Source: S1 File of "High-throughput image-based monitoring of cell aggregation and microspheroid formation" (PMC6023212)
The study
The authors seed human periosteum-derived stem cells (hPDCs) into flat-bottomed, 200 µm wide agarose microwells in a 24-well plate, film them by bright-field microscopy (4x objective, 37°C, 5% CO2), and write software that outlines and tracks the cell mass in each microwell. They use two seeding densities (100 or 250 cells per microwell) and two agarose types (A, B).

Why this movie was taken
It illustrates off-line monitoring of single microwells. It shows six cell masses of the large size (250 cells per microwell) on agarose type B. The centre is the bright-field image; the coloured overlays are software masks, not fluorescence. Each of the six side graphs matches a mask by colour: dotted line, mask area (pixels, left axis); solid line, circularity (right axis); black lines, averages of the six. The plots are drawn as the movie runs. One image every 5 min for 16 h, 193 frames. Scale bar 200 µm.

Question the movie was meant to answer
How do the area and outline of each cell mass behave over time, and how do individual masses compare with the average?

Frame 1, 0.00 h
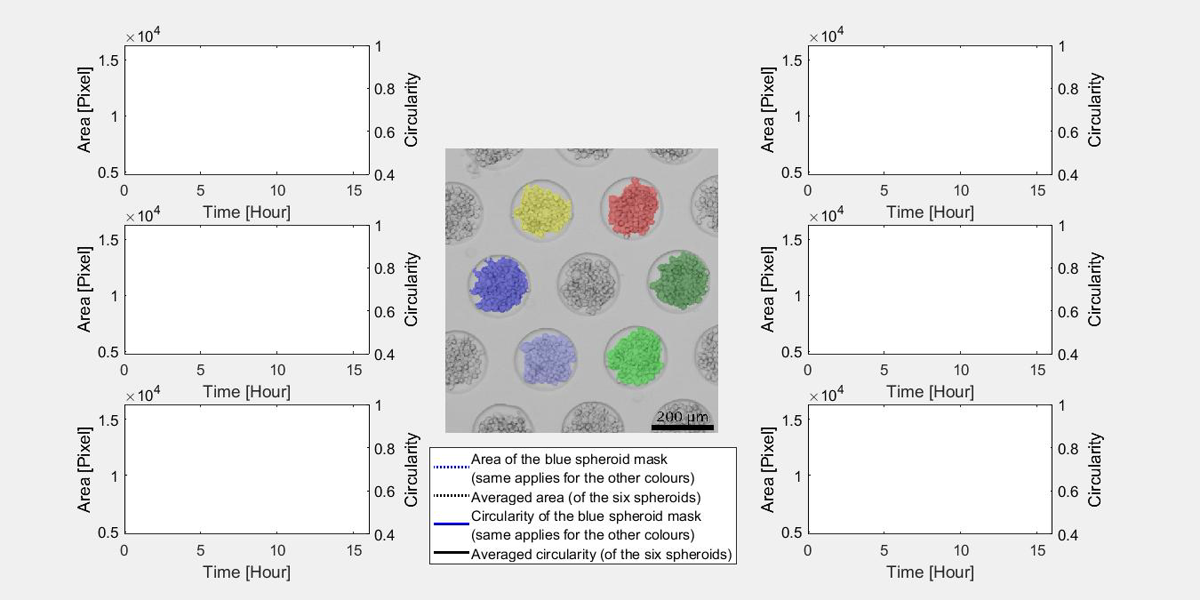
Human periosteum-derived stem cells have settled into non-adhesive agarose microwells, about 250 per well, and stand at the start of aggregation. These are anchorage-dependent progenitors that would normally spread on matrix, but agarose offers integrins almost nothing to grip, so neighbouring cells become the main available foothold. Other human mesenchymal stem cells lose integrin β1 and gain N-cadherin contacts when grown as spheroids (PMC5431137), and in mammary epithelial lines cadherin and actin drive aggregation and compaction (PMC6361217). By analogy, these cells will probably bind one another and pull on those contacts with cortical actomyosin, drawing the loose heap into a compact spheroid.

The experiment follows this through two readouts: projected area, which should fall as the mass compacts, and circularity, which should rise as tension smooths its edge. Area is a two-dimensional proxy, so cells piling upward or being lost could also lower it.

At this point the cells look like a loose, freshly settled population. Individual rounded cells are still distinguishable in the unmasked wells, and the six tracked masses fill much of their wells with ragged edges where single cells or small groups protrude. The masses already differ in outline, probably from how cells happened to land. Contacts may be starting to form, but nothing here shows a shared contractile surface, and the graphs hold no data yet.

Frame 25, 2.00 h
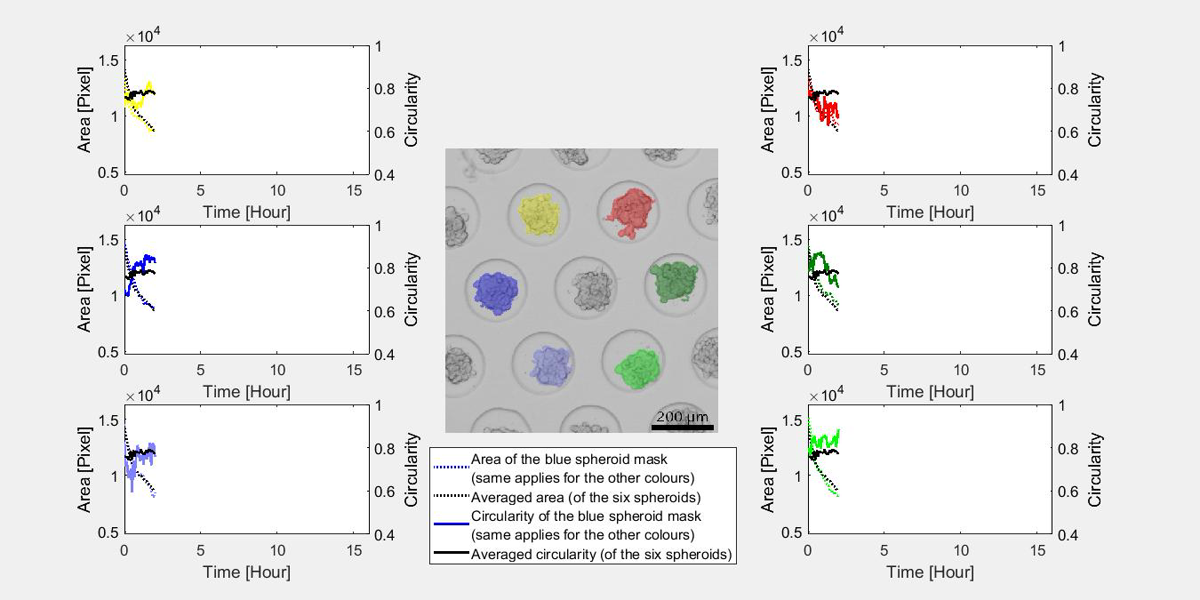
The cells have turned from a loose heap into cohesive, contracting masses, each pulling inward and leaving a clear gap to its microwell wall. Average projected area falls from about 14,500 to under 9,000 pixels, steepest in the first half hour and slowing after that. The unmasked masses shrink too, and few cells are left behind, so cell loss cannot explain most of it. Cells probably form contacts and pull on them with actomyosin already in place, while some climb onto neighbours; a top view cannot separate the two.

Compaction is outpacing smoothing: average circularity barely rises, staying just under 0.8. One mass rounds up steadily from about 0.67 to 0.84, whereas another rises above 0.85 and then falls back as bumps stand out from its edge. A third drops to about 0.65 as it keeps a trailing arm of cells, probably a weakly connected group lagging behind the core. Tension therefore seems to act locally, not yet as one shared surface.

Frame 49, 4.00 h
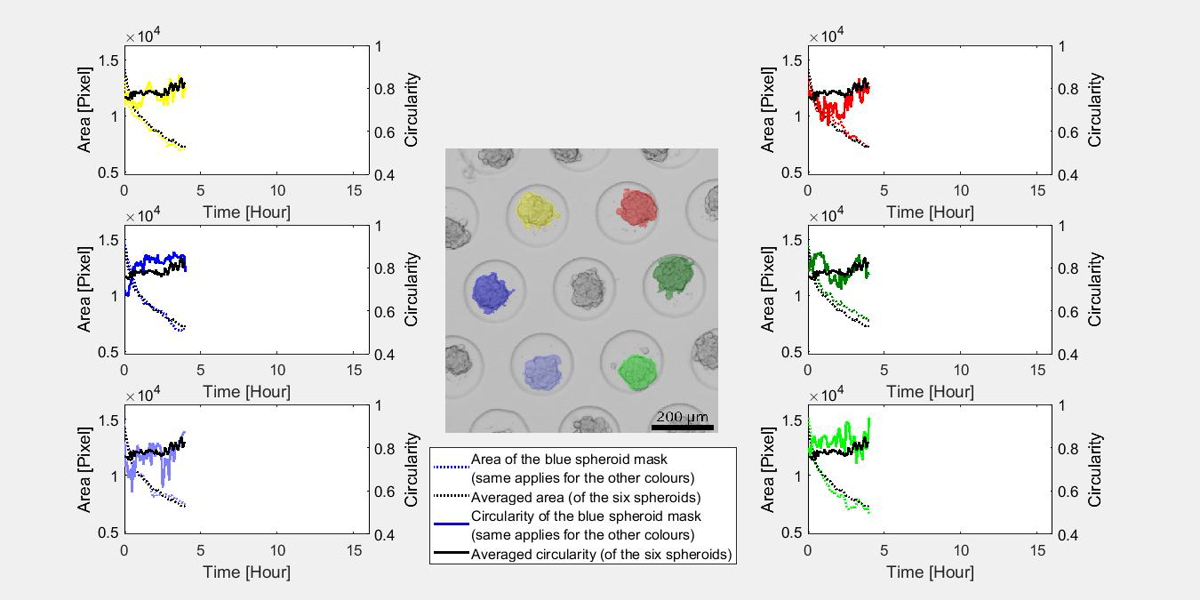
The masses keep compacting, and their edges now begin to smooth, as though tension is starting to act around the whole perimeter. Average area falls only from just under 9,000 to about 7,200 pixels, slower than before, probably because the easy gaps have closed and further shrinkage needs cells to deform or rearrange. Average circularity finally climbs, mostly after 3 h, to about 0.83, and the bodies round up even when thin protrusions are left out.

Two masses draw in arms. The one that trailed an arm at 2 h absorbs most of it by about 2.7 h, and its circularity recovers from about 0.65 to 0.8. A second sends out stout arms on opposite sides at 2.5-3.1 h, dropping to about 0.65, then pulls them in and reaches almost 0.9 by 4 h. Both arms were therefore lagging or extended but still attached groups.

Attachment can also fail. A third mass sheds a rounded cell from its rim at about 2.5 h and another at about 3.9 h; both stay where they were left. The mask sometimes counts them, which causes part of its sharp circularity swings. The slowest-compacting mass rounds up, then drops to about 0.75 as lobes stand out again.

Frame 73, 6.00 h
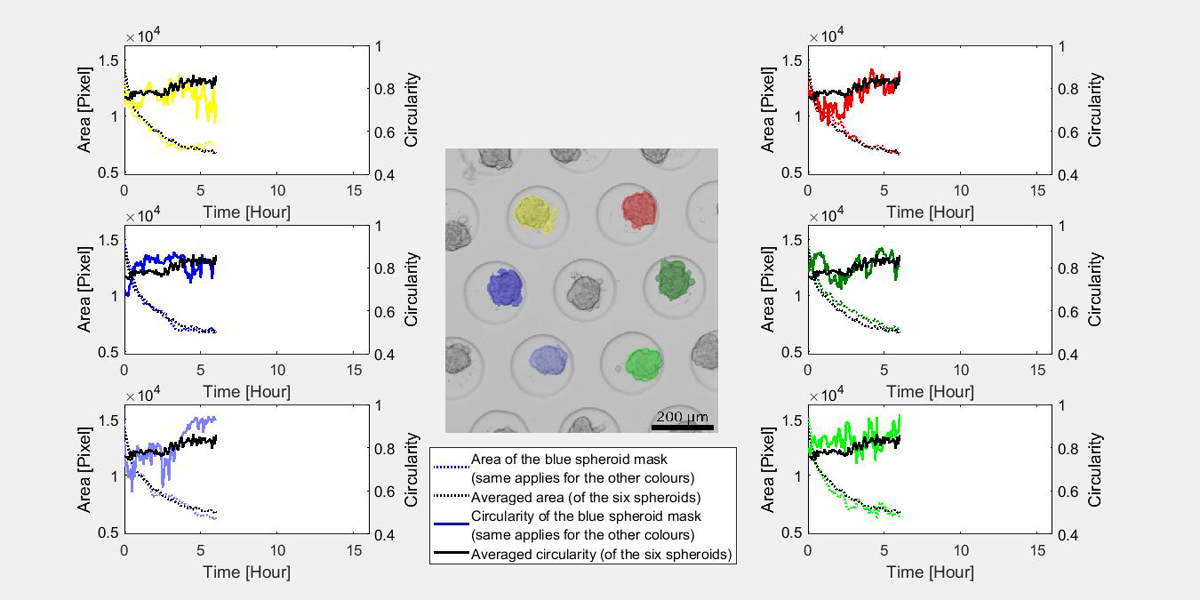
Compaction is slowing in the six masses, while their edges keep remodelling. Average area falls only from about 7,200 to 6,700 pixels, probably because the remaining cells are already packed and further shrinkage has to come from deforming or rearranging them. The slowest mass nearly catches up with the average, so its delay was temporary.

Average circularity levels off near 0.84, but this hides a split. The mass that drew in arms on opposite sides around 3 h is now the roundest and the smallest, holding near 0.93 after 5 h, as expected if tension has become continuous around its edge. Another drops to about 0.65-0.7 as a paler fringe appears beside its dense core. When the mask briefly omits part of this fringe, small loose particles or cells lie there, so it is probably weakly attached cells that the outline bridges. Elsewhere bumps come and go, suggesting mobile surface cells.

Some masses also shift as units within their wells, by up to about 40 µm from the centre, which fits strong cohesion and weak grip on agarose. One moves abruptly at about 4.7 h toward a cell it had shed and seems to cover it, while its other shed cell stays apart.

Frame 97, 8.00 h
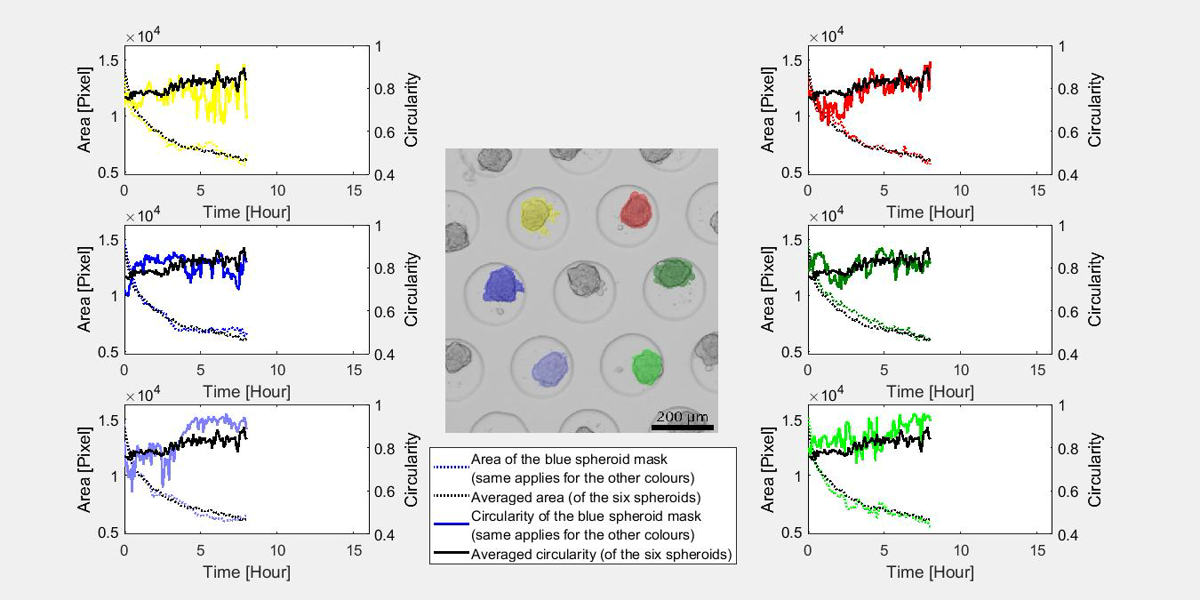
The masses are still tightening: average area falls from about 6,700 to 6,150 pixels, at least as fast as in the previous two hours. Cells in the already dense cores are probably still being deformed and rearranged by cortical tension.

The masses differ in how their rims behave. One has become both smallest (about 5,700 pixels) and very round (near 0.94), consistent with a tensioned edge; a cell it shed earlier still lies free beside it and is not counted. Another extends a rounded cell or small group from its rim at about 7 h; the bump then sinks back and circularity exceeds 0.9, while a separate rounded cell lies beside this mass from about 7.5 h. A third stalls near 7,000 pixels as bumps persist and circularity dips to about 0.65 at 7.4 h, then loses hold of one rounded cell, which is left alone in the well by about 7.9 h. Its surface cells are poorly integrated.

The pale-fringed mass swings between roughly 0.65 and 0.9 within minutes while its core barely changes. A few rounded cells lie clearly apart from it just after 6 h and again near 7.7 h, and its outline alternately includes and omits them, which explains much of the swing.

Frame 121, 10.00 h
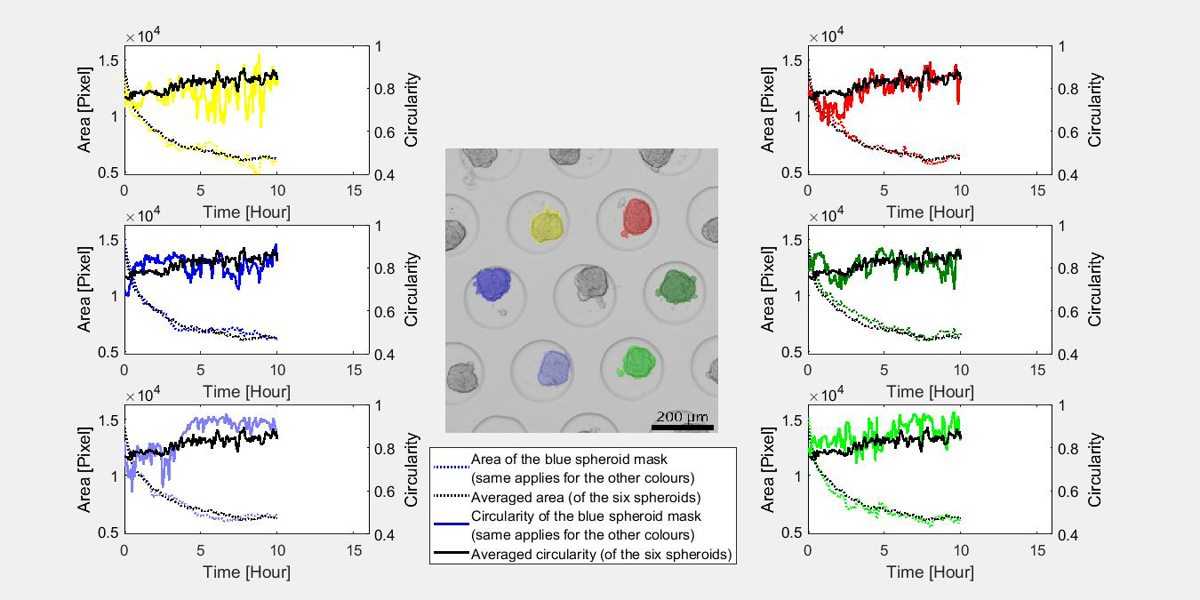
Compaction has essentially stalled: average area bottoms near 6,100 pixels around 8 h, rises to about 6,350 near 9.2 h and eases back to about 6,200. Cortical pull is probably now balanced by the resistance of tightly packed cells. The brief rise could be surface cells loosening, a non-spherical mass tilting to show a broader face, or stray cells being counted; a top view cannot fully separate these. The mass that was smallest at 8 h gains about 600 pixels, partly because it moves up against its shed cell and the outline takes that cell in; its circularity dips to about 0.87, and both changes reverse by 10 h.

Surfaces still remodel as average circularity holds near 0.85. The stalled mass touches its own shed cell, leaves it behind again at 9 h and ends smoother (near 0.87) and close to average area. Another stays fringed by small bumps, dipping to about 0.7 before recovering.

The pale-fringed mass reads only about 5,000 pixels at 8.5-8.8 h, when its neighbouring cells are left out, then jumps by about 1,500 within 5 min as they are counted again. Several masses drift as whole units, up to about 50 µm from the well centre, so they repeatedly meet and leave strays.

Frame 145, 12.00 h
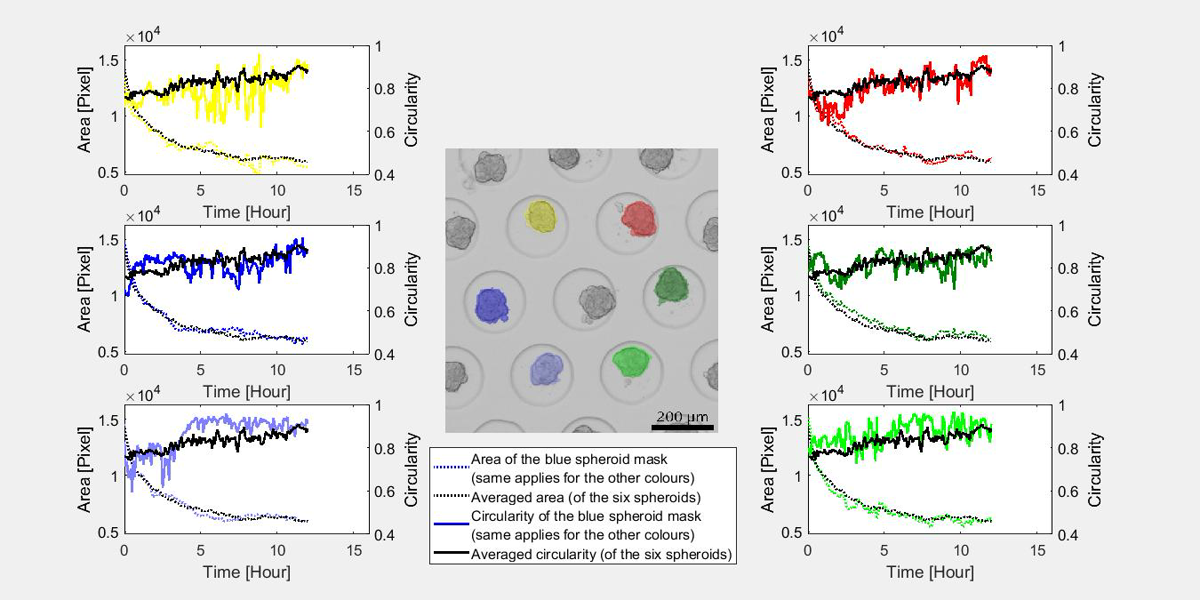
The masses hold their packing while their outlines read smoother. Average circularity climbs from about 0.86 to a peak near 0.9 by about 11.5 h, while average area slips only from about 6,200 to 5,950 pixels. Much of this smoothing comes from cells at the rim being parted from the masses: measured without thin attachments, the bodies keep almost the same roundness throughout, as expected if their tensioned edge was already in place.

The clearest case is a mass that leaves a small clump of rounded cells behind at about 10.7 h and reads 0.93-0.95 until just before 12 h. At 11.75 h it shifts about 50 µm to the opposite side of its well within 5 min and shows a more irregular face, so rolling or tilting also changes the outline. The pale-fringed mass shows its fringe on different sides, then ends compact and round with a mask that fits its core.

The mass that drew in its arms around 3 h becomes more angular, slipping toward the average, so a smooth edge is not fixed.

Another mass drifts back from its wall until, at about 11.5 h, it lies against the cell it shed earlier, which stays a distinct bump: contact, but not yet visible incorporation.

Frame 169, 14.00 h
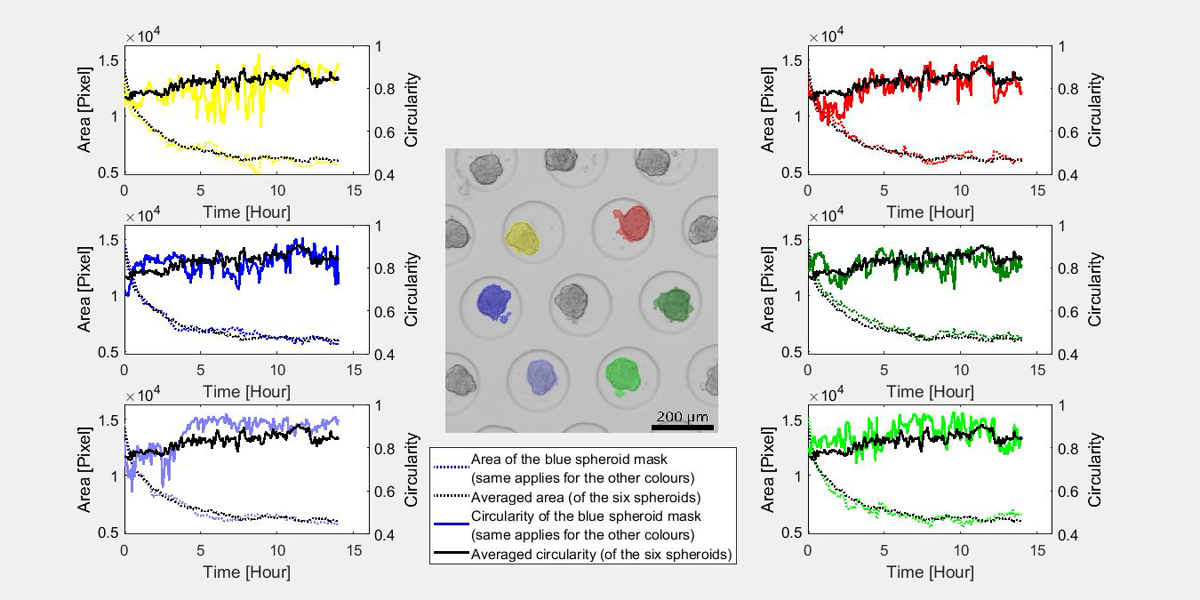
The masses hold their packing while their rims roughen again. Average area ends near 6,000 pixels, little changed, but average circularity drops from nearly 0.9 to about 0.83 within roughly half an hour, then recovers only slightly. The cores are not coming apart: without thin attachments, the bodies lose very little roundness. Stray cells coming back into contact with the masses explain much of the drop.

The sharpest fall, to about 0.75, comes in the mass that had left a clump of cells beside it: at about 12.2 h the clump joins its outline as an irregular arm, and it stays connected to 14 h. A second mass again meets a stray near its lower rim by about 12.4 h and falls to about 0.79. These could be new attachments or simple touching. Another mass ends with small rounded cells strung from its lower rim, near 0.75, among them the cell it met at 11.5 h, now held by a thin link rather than absorbed.

The mass that drew in its arms around 3 h does the opposite, losing its angular edge and returning to about 0.93 at below-average area, perhaps partly by rotation. The pale-fringed mass, now with little fringe, becomes lopsided and drifts as one cohesive unit toward its wall.

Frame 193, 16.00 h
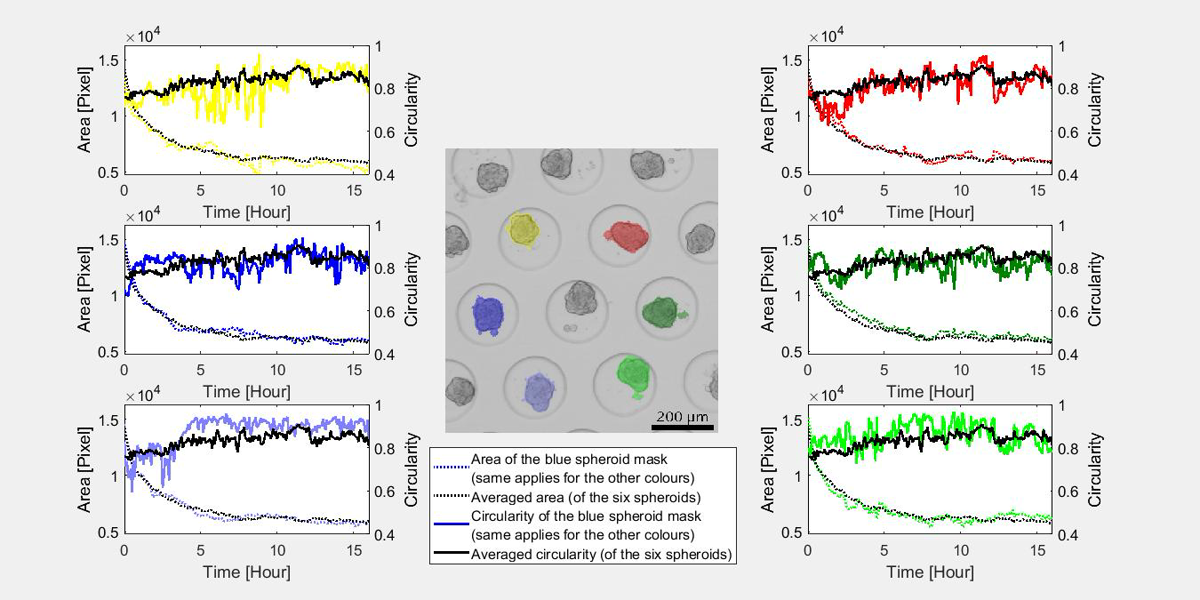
The masses finish packed but not sealed at the surface. Average area eases only from about 6,000 to 5,900 pixels and average circularity hovers near 0.85, so cohesion holds the cores while rim cells keep joining, protruding and detaching.

Detachment is clear in the unmasked mass at the centre: two rounded cells that already hung side by side from its rim before 14 h are left behind at about 14.6-14.9 h as the mass moves off, and they do not rejoin. Their contacts were probably weak; whether they are dying cannot be told, but they were two cells before they separated. The mass with strung cells repeatedly loses and regains one rounded cell: it lies free at about 14.3, 15.4 and 15.8-15.9 h and touches the rim again in the last frame, so it is neither firmly retained nor absorbed. The mass with the irregular arm becomes a tapered body pointing to the same side, through partial incorporation or rotation.

Masses still move as units; the pale-fringed one shifts nearly 60 µm across its well within 5 min just before the end.

Over 16 h, average area falls by nearly 60%, mostly in the first 4 h and similarly across masses. Outline is more individual and reversible, so compaction looks robust, whereas smoothing remains incomplete.

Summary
Periosteum-derived stem cells gain little grip on agarose, so they use one another as footholds and pull a loose heap into a compact aggregate. Contact formation followed by actomyosin contraction is the probable mechanism, but neither cadherin nor myosin is labelled here.

Average projected area falls from about 14,500 to under 9,000 pixels by 2 h and 7,200 by 4 h, roughly 85% of the total loss. It then declines slowly to about 6,100 by 8 h and stays near 6,000 to 16 h, probably because cortical pull is balanced by the resistance of packed cells.

Smoothing lags. Average circularity stays just under 0.8 until about 3 h, climbs to nearly 0.9 by 11.5 h, drops to about 0.83 soon after 12 h, and ends near 0.85. Measured without thin attachments, the bodies smooth mainly between 3 and 4 h and then change little, so much of the later rise and fall reflects rim cells being left outside a mass or meeting it again. One mass draws in two arms around 3 h and stays mostly near 0.9 or above after 5 h, so a smooth edge is attainable but not universal.

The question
Area behaves as a shared, decelerating fall: the six curves follow the average closely, with brief delays in the slowest mass and modest final differences (0, 4, 8 and 16 h). The pale-fringed mass has the lowest plotted area near the end, somewhat above 5,000 pixels. Outline is individual and reversible: one mass stays rounder than average, while others repeatedly fall below it (8, 12 and 16 h).

The movie answers this clearly for area and partly for outline, because masks alternately include and omit loose cells, which causes many circularity swings and, in the pale-fringed mass near 9 h, a false dip in area. A top view cannot separate compaction from piling up or tilting, and six masses in one condition cannot show whether density or agarose matters.

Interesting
1. Compaction precedes smoothing. Local contact pulling may act before tension becomes continuous around the rim. The timing is clear; the mechanism is a guess. Image myosin and cadherin live, and add blebbistatin or cadherin-blocking antibody before and after 3 h.

2. Some rim cells are shed and stay poorly integrated. Single cells leave masses at about 2.5, 3.9 and 7.9 h and tend to stay where they were left, while the mass touches and leaves them again; a pair separates from the central unmasked mass at about 14.6-14.9 h. They could be dying or weakly adhesive; division does not explain that pair, which was two cells before it separated. I am confident of the separations, not their cause. Use viability and caspase dyes, and follow sparsely labelled cells.

3. Whole masses drift up to about 50 µm from their well centres, with occasional shifts of more than 50 µm in 5 min, without coming apart. Movements in different wells are uncorrelated, which argues against a shared shift of the plate or one common flow; protrusive rim cells, release from the wall or local flow remain possible, and rotation is only suspected. I am sure of the drift, measured against the wells. Compare with inert beads or fixed aggregates, and track labelled nuclei by light-sheet microscopy with and without actin inhibition.

